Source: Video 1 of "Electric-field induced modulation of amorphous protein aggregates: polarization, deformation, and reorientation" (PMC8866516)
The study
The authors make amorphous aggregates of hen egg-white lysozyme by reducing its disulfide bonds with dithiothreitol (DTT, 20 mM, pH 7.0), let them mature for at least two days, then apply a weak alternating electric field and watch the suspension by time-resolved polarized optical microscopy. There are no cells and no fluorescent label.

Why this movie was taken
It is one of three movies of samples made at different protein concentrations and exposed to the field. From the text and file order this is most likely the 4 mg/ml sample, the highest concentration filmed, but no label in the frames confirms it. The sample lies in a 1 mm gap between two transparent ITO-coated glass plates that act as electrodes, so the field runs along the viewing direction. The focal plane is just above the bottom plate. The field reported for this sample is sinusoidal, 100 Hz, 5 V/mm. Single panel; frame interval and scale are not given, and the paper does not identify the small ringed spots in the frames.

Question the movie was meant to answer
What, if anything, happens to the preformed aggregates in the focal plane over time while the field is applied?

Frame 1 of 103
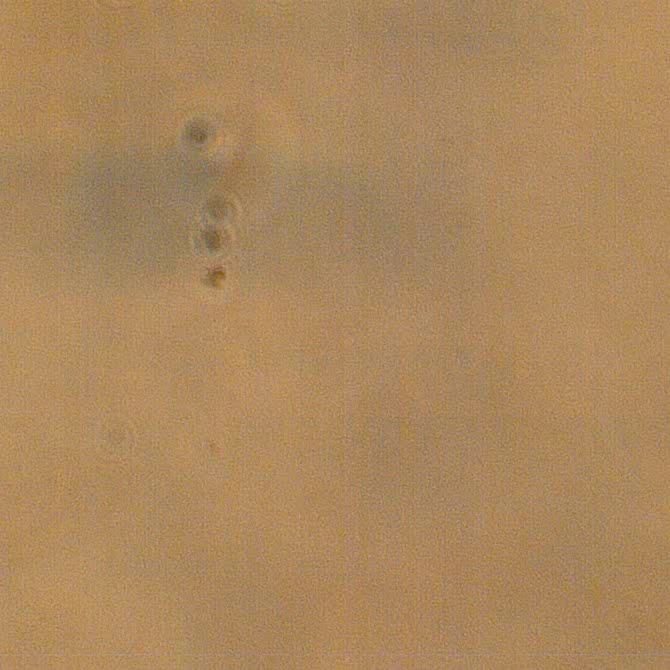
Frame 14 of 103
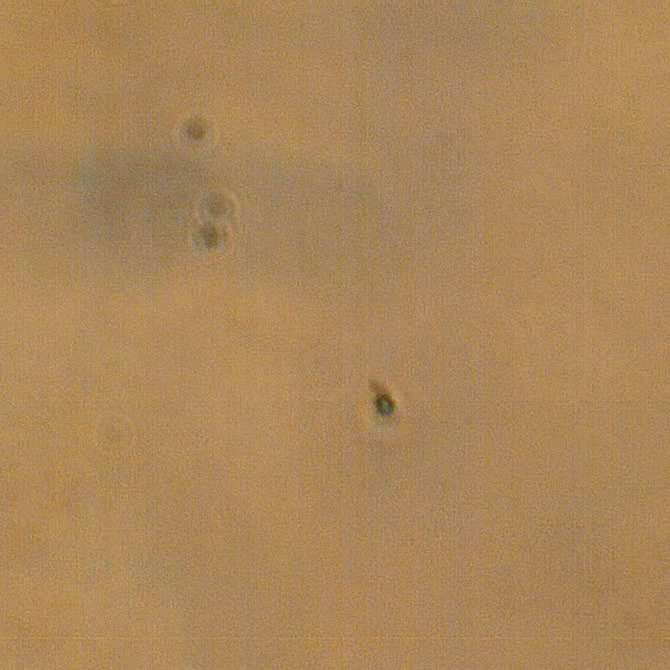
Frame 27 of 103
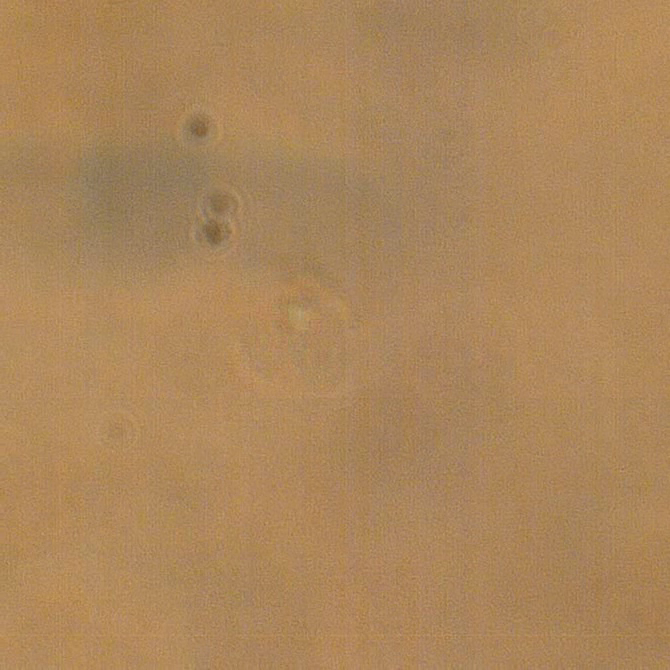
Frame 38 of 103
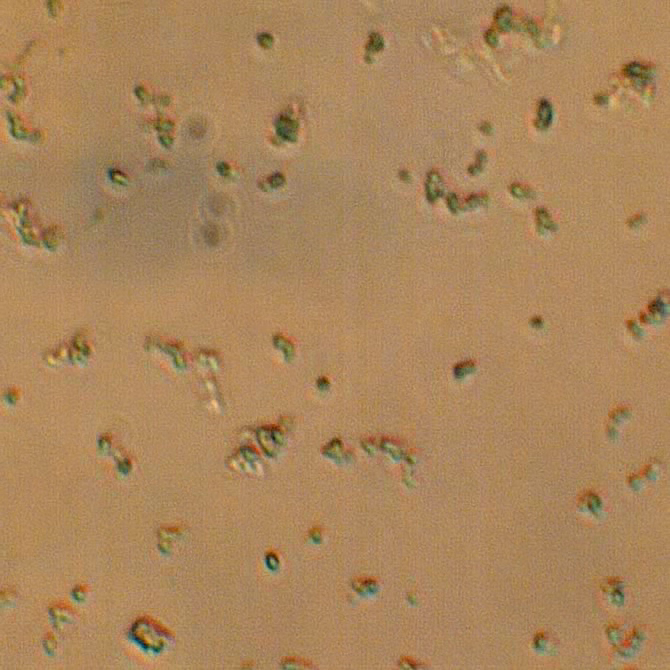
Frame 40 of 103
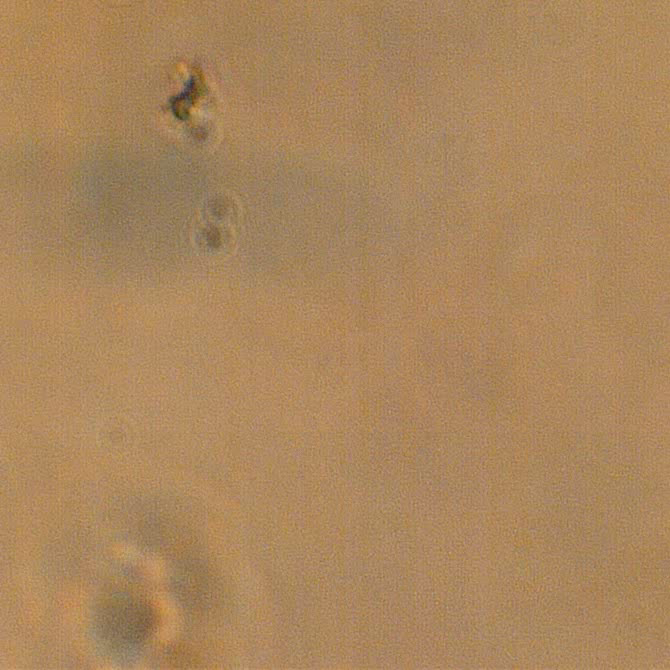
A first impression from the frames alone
Travel direction is tied to the side of focus, with reversal at one height. In the frames, nearly every trackable body moves away from the ringed pair's level while on the dark, pre-focus side. It stalls as it becomes sharp, then moves back once it is bright-centred. The large clump shows this most fully: it is fastest when most blurred (41-45), slows as it sharpens (50-70), stops near best focus (about 72) and speeds up in return as it softens (78-91). The rod grain (dark at 47, bright and returning by 50) and the final grain and aggregate (dark at 94, bright by 97) follow the same rule, while the final dark-going ring travels the opposite way. The inference is a shear profile whose zero-velocity height lies close to the focal plane, crossed by bodies in one vertical sense. It could be a closed roll driven by electrohydrodynamics or heating, or return flow in a sealed gap. If so, the focal plane may lie well up in the liquid, not just above the plate as stated; the abrupt view of a settled layer at 38-39 would fit that. One bright blurred body near the edge (47-50) may be an exception.

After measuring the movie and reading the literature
Drifting protein clumps turn back near focus
Four suspended protein clumps drifted one way along the image and then back, turning at around the time they passed through focus, which suggests that the liquid moves differently at different heights, but neither the heights nor any role of the electric field was tested.

What would prove this claim could not be done: there is no height scale, focus log, field-off stretch or even timing. What is seen is narrower. Of 11 suspended bodies examined, four show both legs of a journey, and all four travel down the image, stall and return. The compact clump goes from y 168 to 421 and back to 263; the large clump 221 to 514 to 252. In three intervals one body goes out while another returns. Camera shift, stage drift or a uniform flow reversing in time cannot produce that. The lateral flow therefore differs between places in the liquid.

Whether height is the controlling coordinate is inferred. The turn falls near the focus crossing in three of four bodies; in the fourth, the focus crossing is poorly defined. Several measurements speak against the first reader's strict rule. The large clump starts back while still dark, as does a dark body at the edge. The final grain moves erratically. Horizontal motion turns before vertical motion in three bodies, and on the return leg it has opposite signs in different bodies. One sharp zero-velocity plane is therefore not supported; a flow turning with height, or a three-dimensional flow, is likelier. Chance coupling in lateral swirls keeps about 20-25%. Uneven frame times and a view jump at frames 46-47 make speed comparisons weak.

The other films give a hint of direction. Bodies landing there pass from pale ring to bright to dark; here the order is reversed, so bodies rise through focus or focus was lowered. This is untested. Neither film is a fair repeat, and the one body tracked there did not clearly reverse. A settled layer appears only in frames 38-39, but those frames resemble a still the paper presents as field-free and may be spliced in.

I opened Figs 1-6. They suggest that the sample is the 0.4 mg/ml one, not 4 mg/ml. The paper already draws crossing, turning paths for two of these bodies and credits electro-osmotic flow. It does not link direction to height in the passages I read. It says the flow strengthens when the field is released, which is awkward for a field-driven roll; a field normal to uniform plates should give no net lateral electro-osmosis (established knowledge). The driver remains open.

Recirculation in a closed cell is ordinary. What is left is a caution that changes read as reorientation or polarization coincide with bodies crossing focus. Calibrated tracer beads with the field off and on would settle it.

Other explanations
(a) Lateral swirls or unsteady 3D flow, coupled to focus by chance (about 20-25%). For: opposed bodies are also at different lateral positions; only 4 two-leg tracks; x inconsistent; turn phases differ. Against: turns near focus in 3 of 4.
(b) Operator moved focus. As sole cause about 5%: focus change does not reverse lateral drift. As contributor about 25%: slow lowering could account for the apparent rise.
(c) Stage drift or uniform flow reversing in time, about 3%. Against: three intervals of opposed motion. A view move at 46/47 is likely but does not explain the tracks within 47-93.
Drivers, not ranked: (d) the authors' electro-osmotic flow. For: the paper says so. Against: nominal field is normal to uniform plates, at 100 Hz and 0.1 M, so simple linear electro-osmosis should average to zero laterally (established physics); edge, electrode or nonlinear flow remains possible. (e) Thermal circulation from lateral heating needs no threshold (established); no temperature data.

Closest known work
Nearest, opened: PMC8866516 (the source). Same bodies; draws the crossing, turning paths of PAa and PAb and attributes drift to electro-osmosis. Left as new: PAc and the small body also reverse, opposed motion recurs in 3 intervals, and turns fall near focus in 3 of 4 bodies.
Opened, passages: PMC10473993, AC electroconvection in cellulose nanocrystal suspensions with contra-rotating rolls. Same: AC-driven circulation. Differs: liquid crystal in toluene, at least 4.6 kV/cm at 1 kHz, inferred from patterns, no particle heights.
Listing only: PMC8247933, review of electro-osmosis under a field tangential to the wall.
Return flow in closed cells with a level where velocity changes sign is textbook (established knowledge); searches 28, 29, 35, 36, 37 gave no direct match, and the search covers titles and abstracts only.

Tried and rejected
- Camera drift as cause: spots fixed within 6 px; opposed motion remains.
- Correlating frames 37/40 with 38/39 to find a blurred settled layer: 0.12-0.17, against 0.12 between 38 and 39 themselves, so no power; texture SD used instead.
- Reversal in Videos 2 and 3: focus at the plate, not a fair test; the one tracked body did not clearly reverse.
- Signed contrast as focus side: computed, used only for the darkest frame; unreliable in faint bodies and in the small body. No direction-against-focus statistic was obtained.
- True velocity against height: no z scale or even timing.

